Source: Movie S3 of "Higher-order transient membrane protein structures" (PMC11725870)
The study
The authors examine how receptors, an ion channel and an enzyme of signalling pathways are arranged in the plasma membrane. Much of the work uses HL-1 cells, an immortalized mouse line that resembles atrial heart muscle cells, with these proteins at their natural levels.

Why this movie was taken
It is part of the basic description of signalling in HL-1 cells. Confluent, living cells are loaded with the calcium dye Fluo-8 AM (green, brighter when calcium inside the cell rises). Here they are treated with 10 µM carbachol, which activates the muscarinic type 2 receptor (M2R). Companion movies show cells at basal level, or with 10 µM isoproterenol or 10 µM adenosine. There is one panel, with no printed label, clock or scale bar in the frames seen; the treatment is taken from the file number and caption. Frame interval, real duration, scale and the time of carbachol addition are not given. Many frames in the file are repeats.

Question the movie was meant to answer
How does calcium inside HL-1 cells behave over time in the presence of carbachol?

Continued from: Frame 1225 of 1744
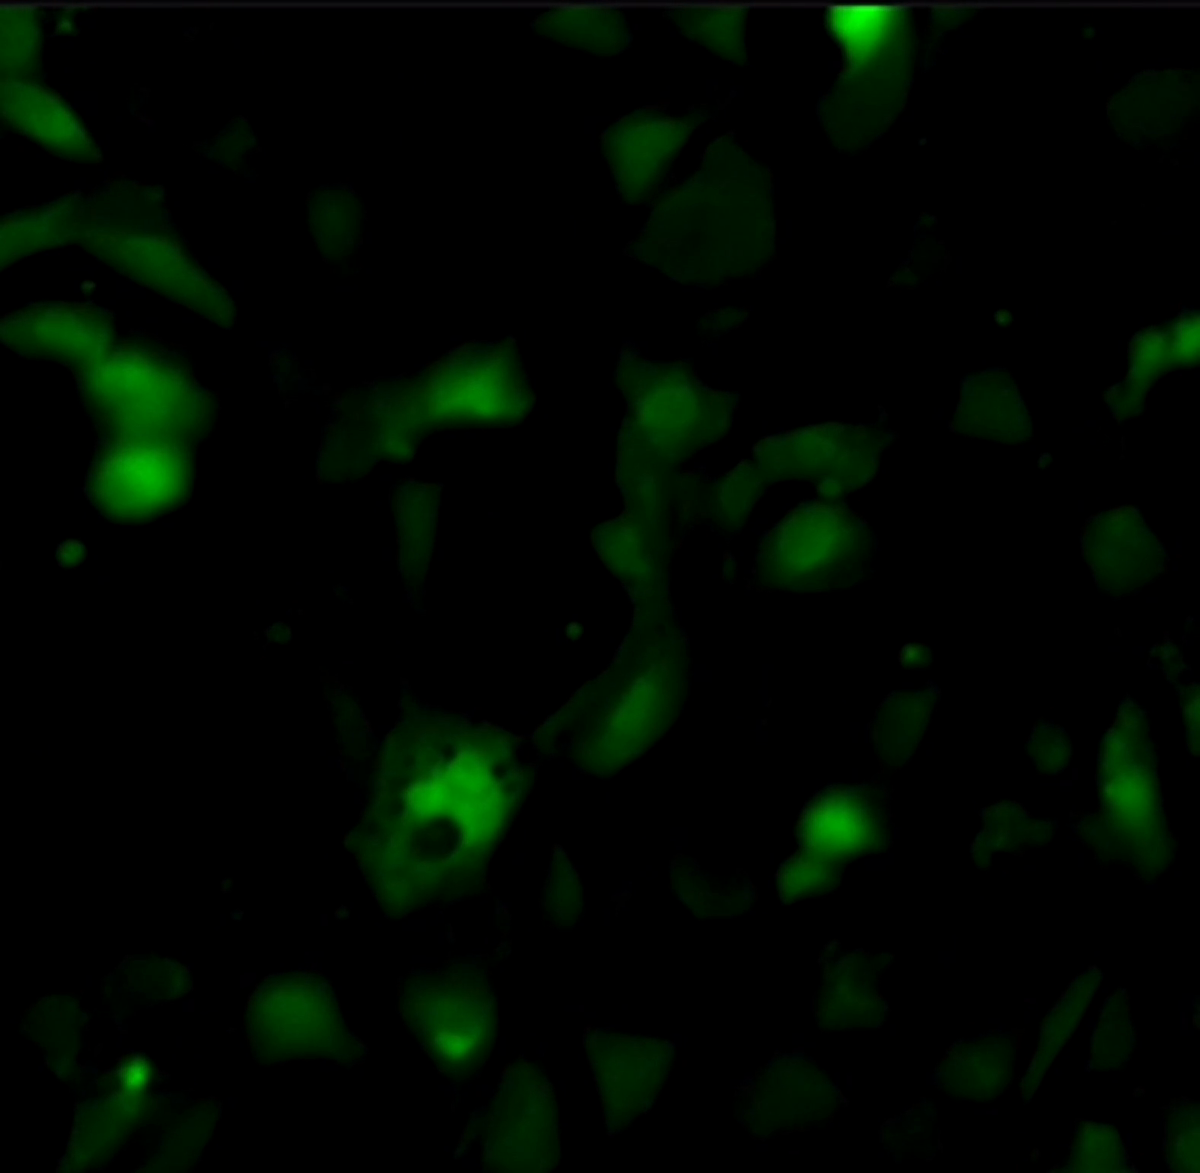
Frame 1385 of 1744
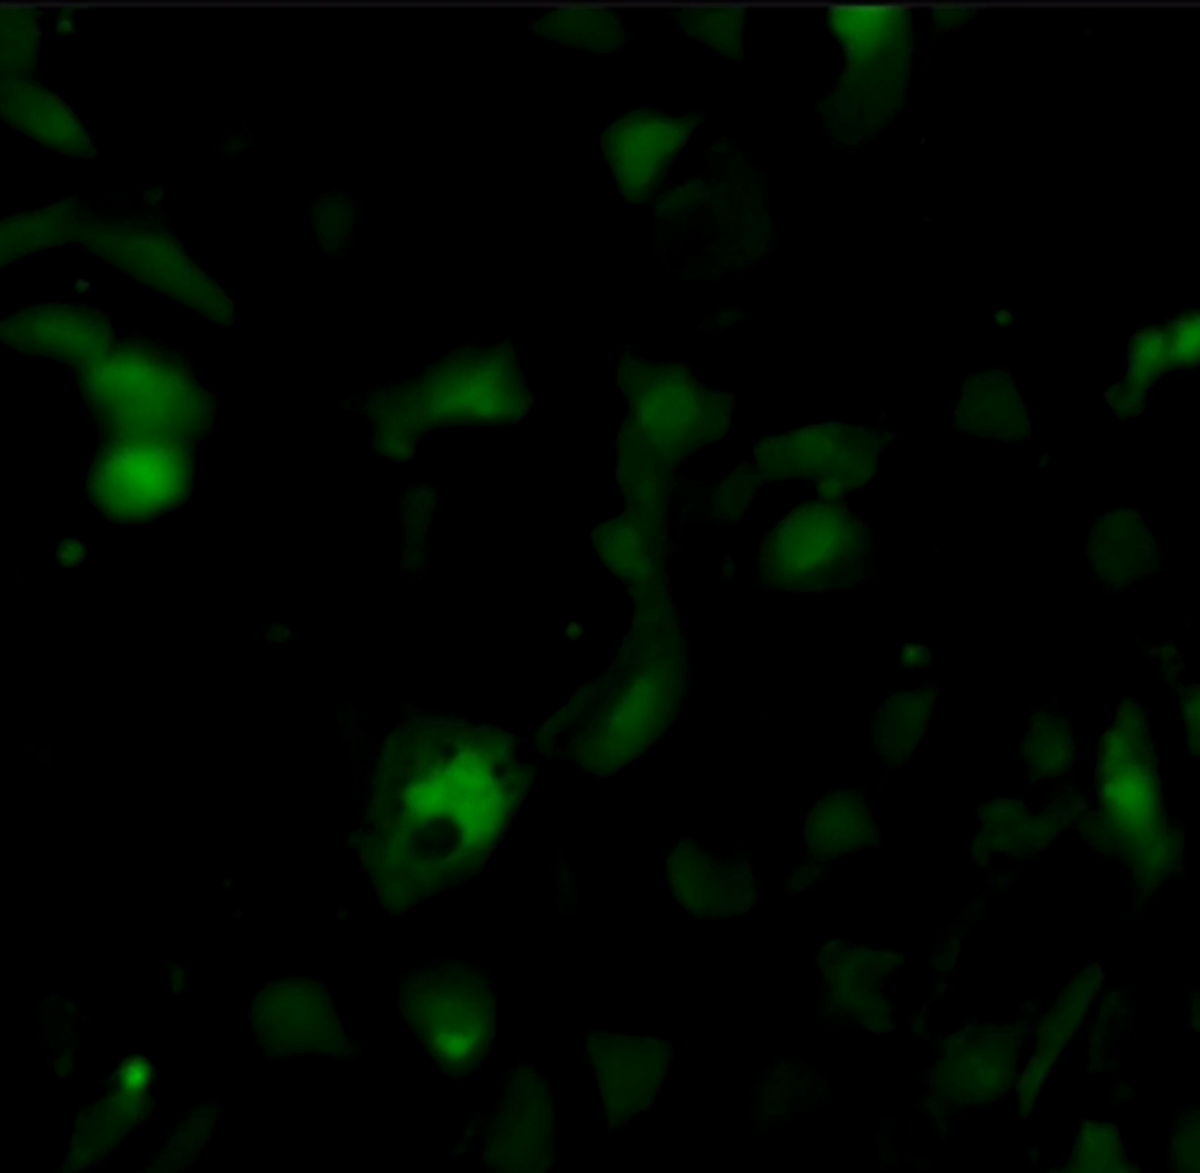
HL-1 cells toward the lower right begin a new, grouped calcium rise at the very end of this interval, while most of the layer is still recovering from the last one. Thin processes between the spindle-shaped cells emerge from darkness together, the lobed cells there brighten, and the long bright cell at the right regains a tail. The earlier shared rise also began on this side, so this may be the start of a second one, perhaps from a local pacemaker or a repeatedly releasing cell group. Recurrence would make a single front of added carbachol a less likely cause.

Before this, the upper body of the two-lobed pair loses most of its Fluo-8 signal steadily and the lower one almost vanishes, so both complete their transients. The broad polygonal cell near the upper edge and the arch's left limb also fade, fitting continued clearance. The crescent-shaped cell beside the pair climbs gradually instead, still out of phase. M2R has therefore not prevented renewed activity, if carbachol is already acting.

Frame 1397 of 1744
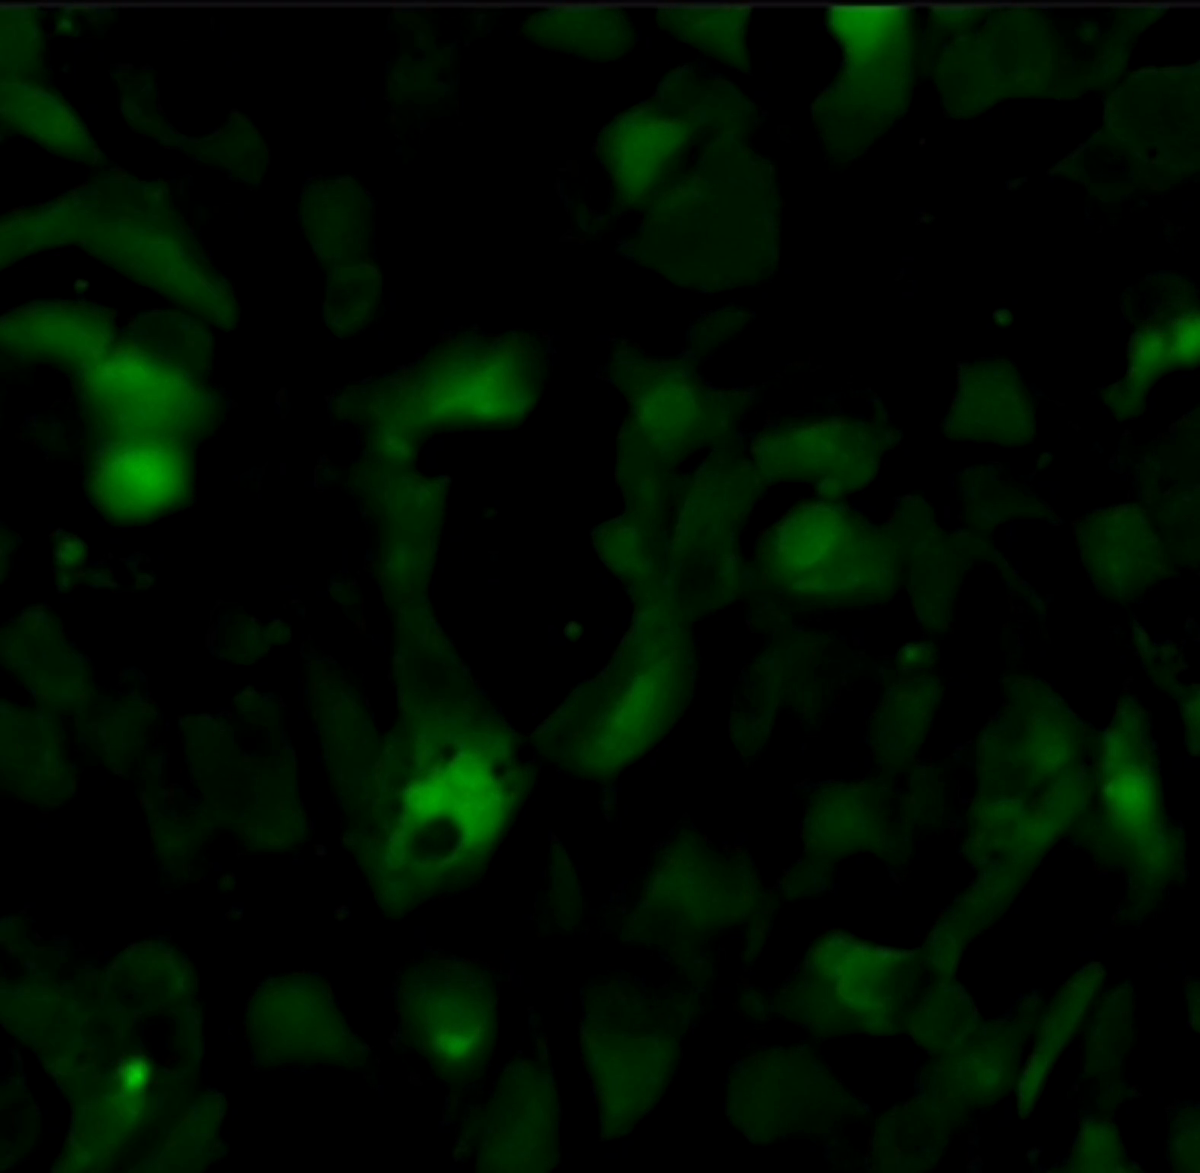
HL-1 cells now carry a second shared calcium rise across the layer, confirming that the group seen starting toward the lower right was its leading edge. Fluo-8 signal first fills the cells there and those just right of the column. The elongated cell linking the arch to the mottled cell, the broad polygonal cell near the upper edge and flat cells on the left follow, and a thin cell at the upper left comes last.

This repeats the earlier direction and much of its order, so a recurring trigger on the right, probably a pacemaking group, fits better than a front of added carbachol. The crossing takes about 12 frames, and flat cells again light up around dark ovals, probably nuclei, that begin to fill a few frames later. Each cell rises within a few frames and stays high, whereas recovery after the first rise took tens of frames in the quickest cells and hundreds in others. That favours conducted excitation with ryanodine-receptor release. The average gain is about 60% of the first rise, which may reflect bleaching or less calcium available.

About 507 frames separate the two shared rises, against about 120 in the untreated companion culture and 56 with isoproterenol. If the frame spacing matches, M2R activation probably slows the trigger about fourfold without blocking conduction.

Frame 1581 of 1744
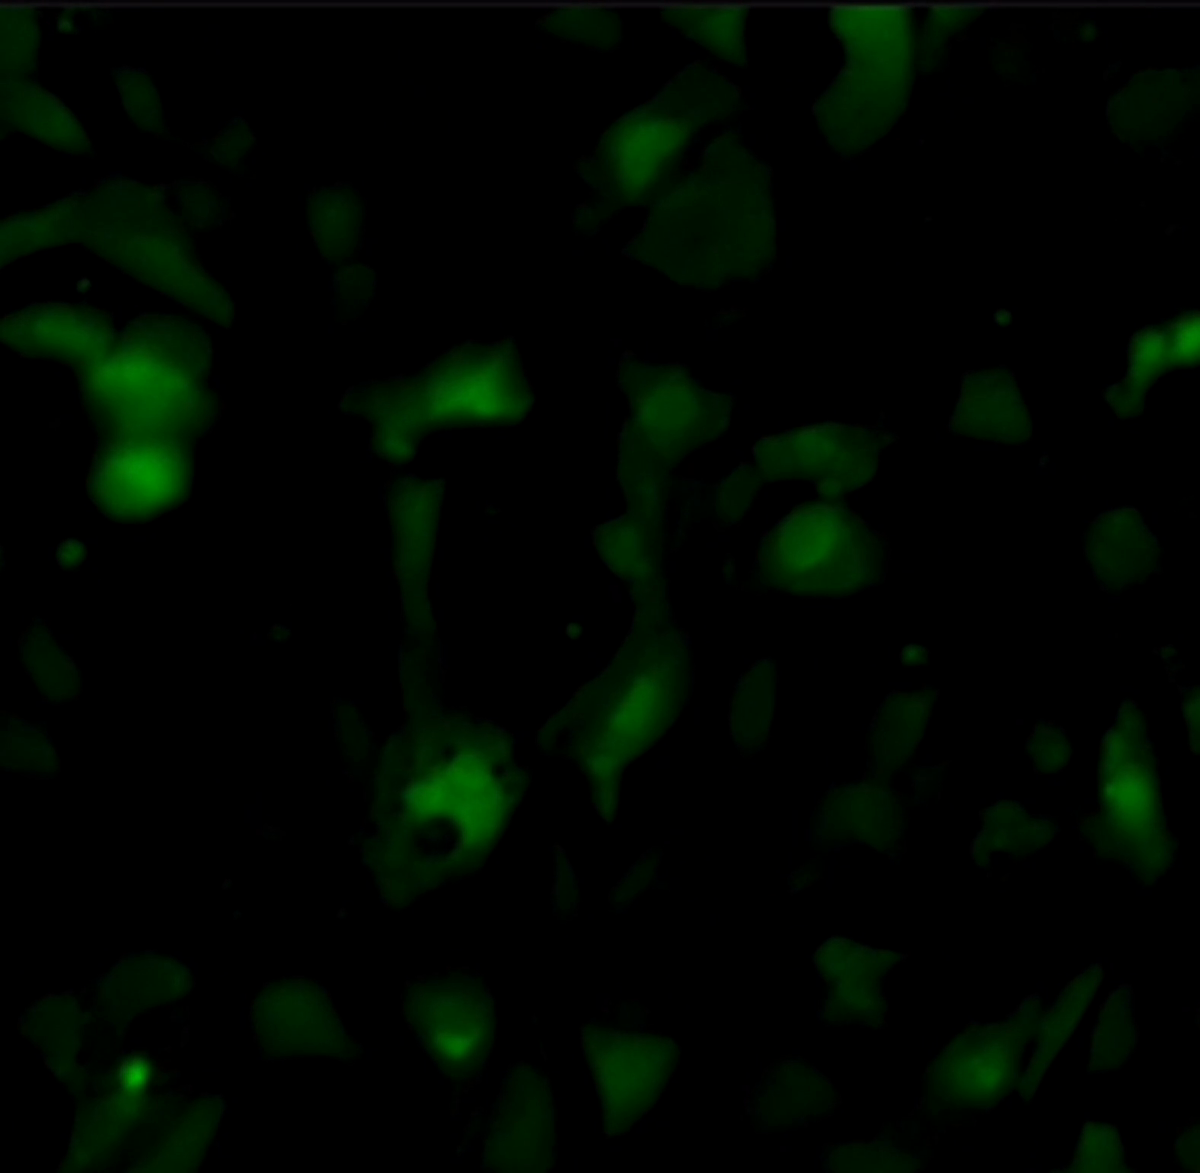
HL-1 cells are clearing calcium after the second shared rise, fastest at first. The flat cells on the left and the thin processes toward the lower right lose much of their Fluo-8 signal within about 60 frames, though an oval, probably a nucleus, stays lit longer in one of the left cells, as it did after the first rise. The polygonal and lobed cells, and the cell linking the arch to the mottled one, decline more gradually. The left cells were recruited late yet fade early, so clearance rate, probably set by each cell's SERCA and exchanger activity, seems to matter more than recruitment order. Thin cells also reach the display floor sooner because they are dim even at their peak, so cells could look shrunken without retraction.

Some cells go against the trend: the column's foot process, the triangular cell near the lower edge and a compact cell beside the lower-right spindle all brighten. As after the first rise, the shared response gives way to local release or entry, but fewer cells now take part. No third shared rise appears, whereas the untreated companion culture would have begun another after about 120 frames.

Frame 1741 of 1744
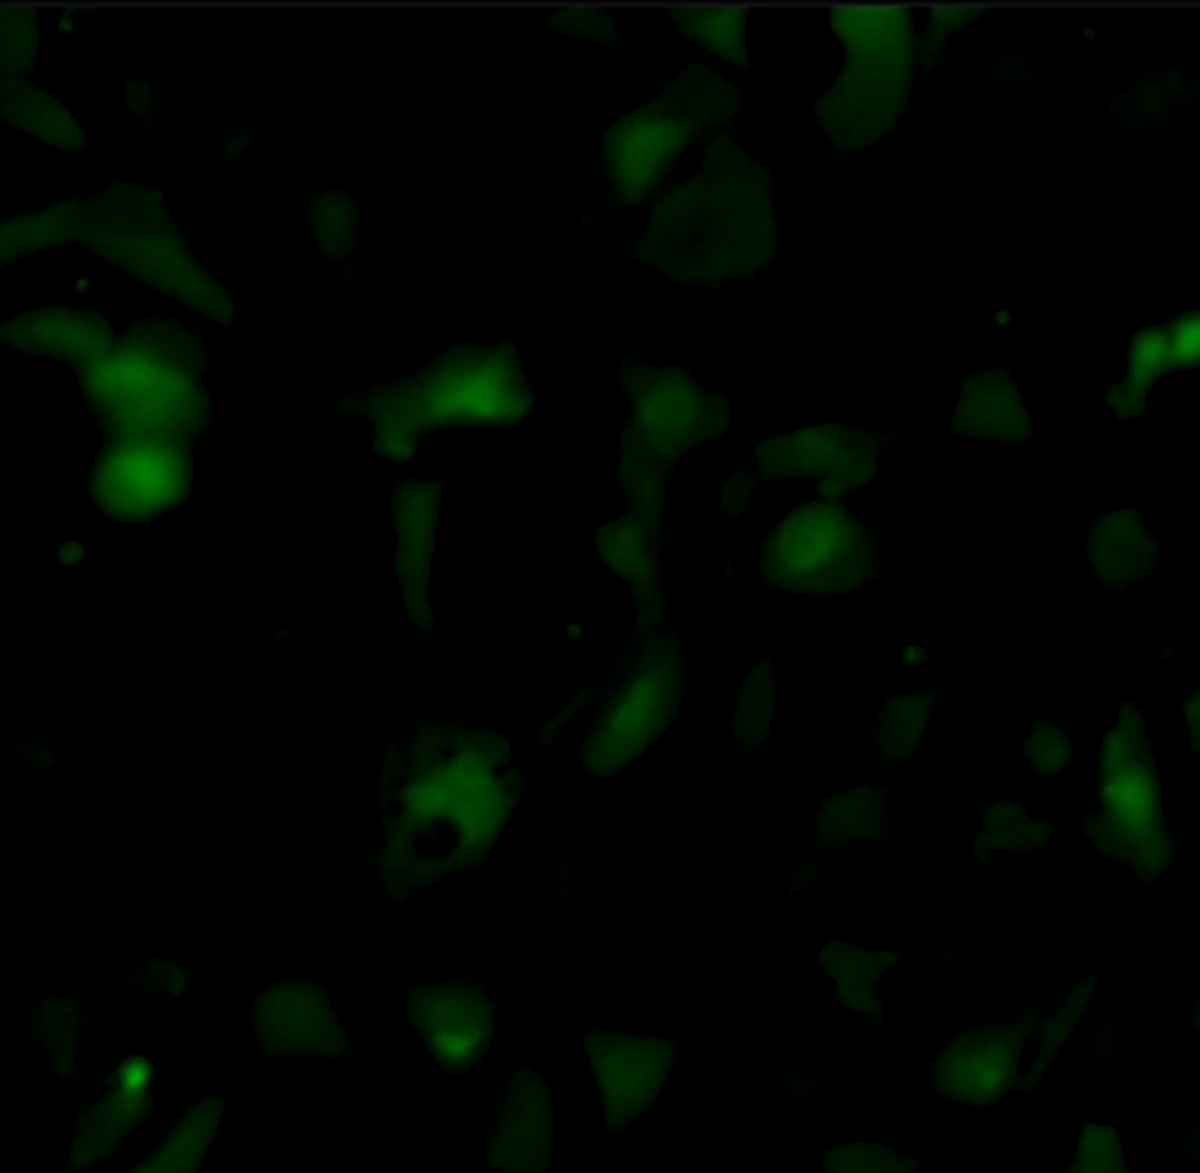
HL-1 cells keep returning toward low calcium after the second shared rise, and almost none brightens against the trend; at most a faint oval at the upper edge begins to reappear. The column's foot process, rising earlier, now fades from view, so that local rise was transient. The compact cell beside the lower-right spindle stops rising and slips only slightly, while the slim cell next to it nearly disappears. Cells at the upper right and lower left also sink into darkness.

Recovery partly repeats its earlier order: the right slender V cell disappears before its partner, and the elongated cell touching the mottled one vanishes while the tapered cell above it persists. Such repetition suggests stable differences in clearance, probably SERCA and exchanger activity, or in dye loading. Dimming of brighter cells and of small particles suggests some bleaching.

The shared rises began about 507 frames apart, and only about 350 have passed since the second, so this quiet alone is unremarkable. The whole record is more telling: two shared rises in 1741 frames, where the untreated companion culture's pace would give about 14. If the frame spacing matches, this agrees with the published caption that carbachol slowed the oscillations. M2R-driven GIRK current and lower cAMP are the likely causes, though nothing here reports either.

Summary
HL-1 cells keep cytosolic calcium low through clearance, probably by SERCA and the sodium-calcium exchanger, and raise it by entry or store release. From frames 1 to about 873, single cells brighten and fade out of step, taking tens to hundreds of frames each. A shared rise then sweeps from the right, strongest toward the lower right, to the far left within about ten frames (877-886), doubling average Fluo-8 signal and revealing many dark cells. It plateaus until about 925 and recovers unevenly, with half-recovery after about 140 frames. A second, smaller shared rise starts on the same side near 1384, crosses by about 1399, then fades; frame 1741 is quiet again.

Layer-wide crossing far faster than the spread seen within one cell fits excitation conducted through gap junctions, with L-type entry triggering ryanodine-receptor release, better than an IP3 or ATP wave. Bleaching or dye loss probably adds a slow decline, since small particles and the brightest cells dim throughout. The display floor and ceiling hide the weakest and strongest changes.

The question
Largely answered in pattern. With carbachol, calcium stays dynamic but shared rises become rare: two in 1744 frames, 507 frames apart. The untreated companion movie shows one about every 120 frames, and the isoproterenol movie about every 56. If the frame spacing is the same, shared rises are roughly fourfold slower, in line with the published caption that carbachol slowed the oscillations. Solitary single-cell rises are frequent before the first shared rise and nearly absent between rises in the untreated culture. They also occur with adenosine, so they may mark Gi-restrained cells in general. Carbachol at 10 µM opens GIRK channels in HL-1 cells (PMC11725812), which makes GIRK current a likely cause, but this movie reports neither voltage nor cAMP. Limits are one field per condition, unknown real time and time of addition, and a dye that gives no absolute calcium.

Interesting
1. Both shared rises begin on the right, and the untreated field has repeated right-to-left sweeps too. A local pacemaking group could drive them, and carbachol may slow that trigger rather than block conduction. I am confident of the direction but not the cause, with only two events here. Voltage imaging with GIRK block, gap-junction block or apyrase would separate the possibilities.

2. In flat cells, cytoplasm lights first around dark ovals that fill over about 10 to 20 frames, and some stay lit after the cytoplasm fades (883-952 and 1390-1441). These are probably nuclei; delayed, slower nuclear transients are known in ventricular myocytes (PMC6373492). Confidence in the sequence is high, in the identity moderate. A nuclear stain would test it, and would also show whether isolated ovals seen at other times are nuclei or whole cells.

3. The broad mottled cell already has a ring with a brighter centre at frame 1. The centre darkens gradually through the first 800 frames while perinuclear signal later more than doubles, leaving a sharply bounded dark disc. It barely fills during the shared rises, unlike the other ovals, so a vacuole in a stressed cell is somewhat likelier than a nucleus. Nuclear, lysosomal and viability dyes would resolve it.

